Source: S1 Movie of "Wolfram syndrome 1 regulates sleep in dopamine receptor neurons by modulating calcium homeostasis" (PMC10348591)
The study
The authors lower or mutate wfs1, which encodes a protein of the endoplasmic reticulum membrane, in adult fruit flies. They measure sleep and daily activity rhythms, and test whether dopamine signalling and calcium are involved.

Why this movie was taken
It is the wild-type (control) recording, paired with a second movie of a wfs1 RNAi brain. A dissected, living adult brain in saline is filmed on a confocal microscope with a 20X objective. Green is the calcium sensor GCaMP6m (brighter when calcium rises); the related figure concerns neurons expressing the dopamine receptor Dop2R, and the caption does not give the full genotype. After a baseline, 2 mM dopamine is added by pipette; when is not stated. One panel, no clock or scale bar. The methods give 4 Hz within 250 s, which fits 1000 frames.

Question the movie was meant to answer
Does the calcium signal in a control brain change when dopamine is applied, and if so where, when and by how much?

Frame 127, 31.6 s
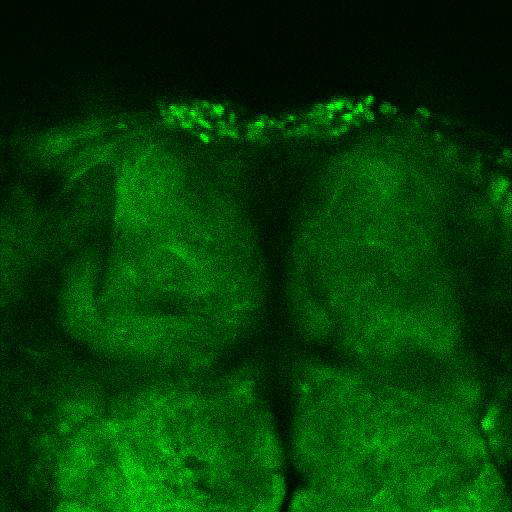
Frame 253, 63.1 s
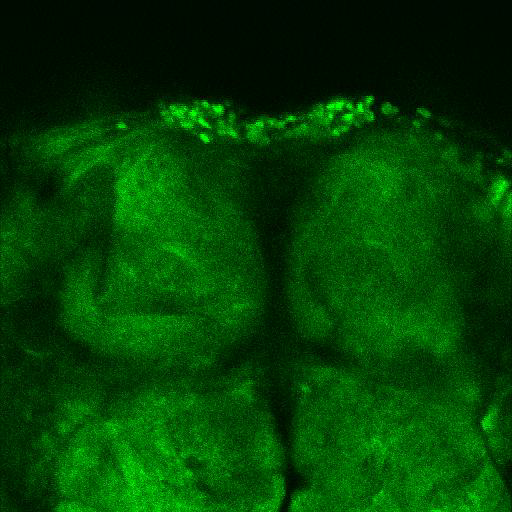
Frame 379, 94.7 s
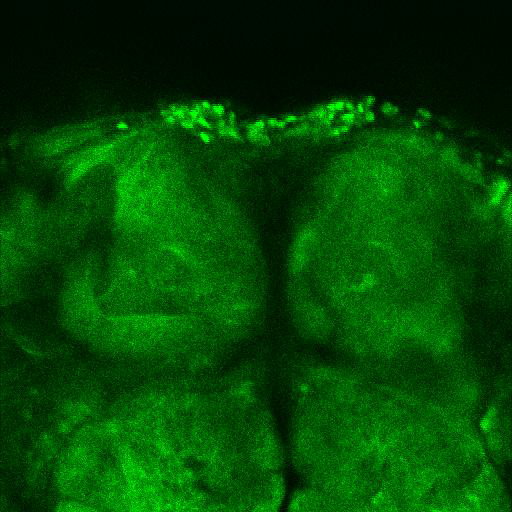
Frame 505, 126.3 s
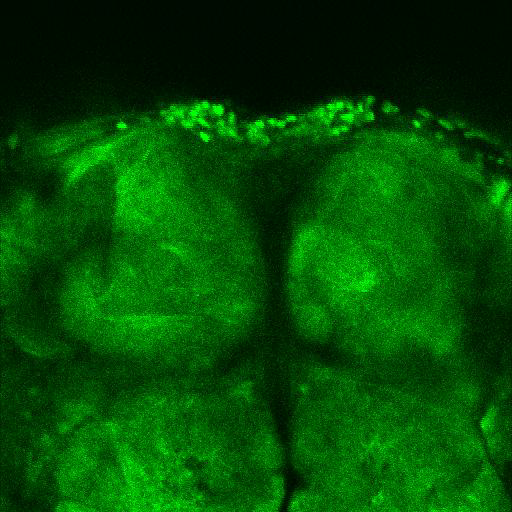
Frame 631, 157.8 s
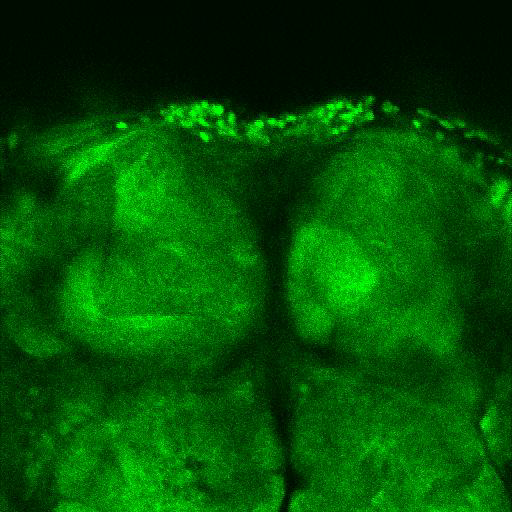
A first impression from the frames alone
The domain ignites from two separate foci before its interior fills in. Seen: a compact branched patch emerges from about 70 s, the midline-facing rim brightens clearly at about 85 to 95 s, and the interior between them rises only at about 110 to 121 s. The deep patch lies in the part that later becomes brightest. Inference: this looks like recruitment from initiation sites, with tens of seconds between steps, much slower than spike conduction. Possible causes are slow diffusion of dopamine, regenerative ER release, potassium or transmitter build-up, or different thresholds in axon groups. Wfs1 is linked to ER calcium handling, so a store-dependent step would matter to this study.

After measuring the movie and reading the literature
Fly memory centre lights up in steps
In one control fly brain given dopamine, two parts of the right memory-centre lobe brighten together, and most of the region between them makes its main rise about 24 seconds later, in a step that shows no slow wave leaving those two parts.

What cannot be answered comes first. This is one domain in one control brain; no second control movie exists, and neither the axon type nor the cause was tested.

Within that limit the first reader's observation holds. Two islands in the right medial domain, a strip facing the midline and a deep curved patch about 70 pixels away, climb from roughly 68-80 s, while the tissue between them lags. At frame 401 they stand at 2.2 and 1.7 times baseline, against 1.3 for the interior and 1.1 for the ventral lobule. Neither was a bright structure beforehand. One antennal-lobe window and the dorsal cortex change slightly over the same period, so small local movement is possible, but it would not produce two- to threefold rises with fixed outlines.

The interpretation needs narrowing. The islands are not independent: their time courses match each other (0.83) better than any other region (at most 0.51), with half-rises one second apart. The interior is not silent in their step. It rises by about a quarter of baseline, 2.5-3.5 s later, so quick spread at that stage cannot be excluded. Its main step comes at about 114 s, together with the other regions measured (7 of 7 between 114.0 and 115.5 s), and its timing is unrelated to distance from the islands; artificial fronts of 8 pixels per second or slower would have been seen. This step is not perfectly simultaneous: scatter is 1.2 s against 0.3-0.4 s in simulation, and edges come later. I had blamed blur for the smooth onset gradient. Tested, blur fails, whereas overlapping steps at fixed times reproduce it.

I therefore favour axon groups with different latencies, at about even odds, with the islands as one early group crossing the plane twice. The order beta', gamma, beta is a guess from the expression figure. Spread, dopamine penetration and a network event remain, and ER release is untested.

The paper's S8F averages the mushroom body: a slow and then steep rise, later in wfs1 RNAi, with no spatial order. The RNAi movie shows a small smooth rise and no islands, which is one brain of another genotype.

The nearest result is a 2007 study in which nicotine or acetylcholine caused a delayed, thapsigargin-sensitive calcium rise passing through alpha'/beta', gamma and alpha/beta lobes in order. What is left as new is a similar staged recruitment under bath dopamine, within two minutes, in one brain. Onset maps of the 17 control recordings, with lobe markers and thapsigargin, would decide it.

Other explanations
Spread from the islands (ER release, potassium or transmitter build-up): 20%. For: islands first; the 2.5-3.5 s step-1 lag in the interior. Against: step 2 timing is unrelated to distance from the islands, fronts at or below about 8 px/s excluded. Faster spread and spread through depth are open.
Slow dopamine penetration as main cause of the order: 15%. For: long delay, medial surface early. Against: deep patch no later than the rim, and within step 2 edge blocks are later, not earlier, than central ones.
Whole-network or tissue-depolarisation event: 10%. For: step 2 shared by several territories, long plateau, 2 mM dose. Against: step 1 strongest in two islands; antennal lobe rises only about 8% above F0.
Focus or movement: 5%. For: antennal-lobe edge and dorsal cortex change during the movie. Against: interior texture stable, 2.5-3.4-fold rises with fixed outlines.

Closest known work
PMC1803028 (passages read) is nearest: nicotine or acetylcholine gives a delayed secondary calcium rise in the lobes (mean 8 min), in the order alpha'/beta', gamma, alpha/beta, where subdivisions could be identified; thapsigargin-sensitive and reduced in dunce. Same: slow ordered recruitment of territories. New here: direct bath dopamine, within about 2 minutes, ex vivo, and islands within one medial-lobe domain; n=1.
PMC4596083 (passages read): nicotine response starts in calyx/cell bodies, medial lobes about 10 s later.
PMC9145224 (passages read): bath dopamine on dissected brains changes later evoked responses; no direct spatial sequence in passages read.
PMC5262376 (passages read): dopamine alone induces enhancement of evoked responses.
PMC10616905 (passages read): heterogeneous bouton calcium after odour-dopamine pairing.
PMC7541083 (abstract only): localised inhibition in Kenyon cell axons.

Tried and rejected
My earlier idea that optical blur of the islands makes the smooth onset gradient: tested and rejected; overlapping step maps reproduce it. Calling step 2 'synchronous': narrowed, since its scatter exceeds simulation. Noise-scaled onset thresholds as a ranking: not used, because quiet regions are favoured, but reported. Phase-correlation jumps in the lateral-streak window: not used as motion, the window takes in the brightening domain. S1 against S2 as a genotype effect: rejected, one brain each. NMF only as a guide.

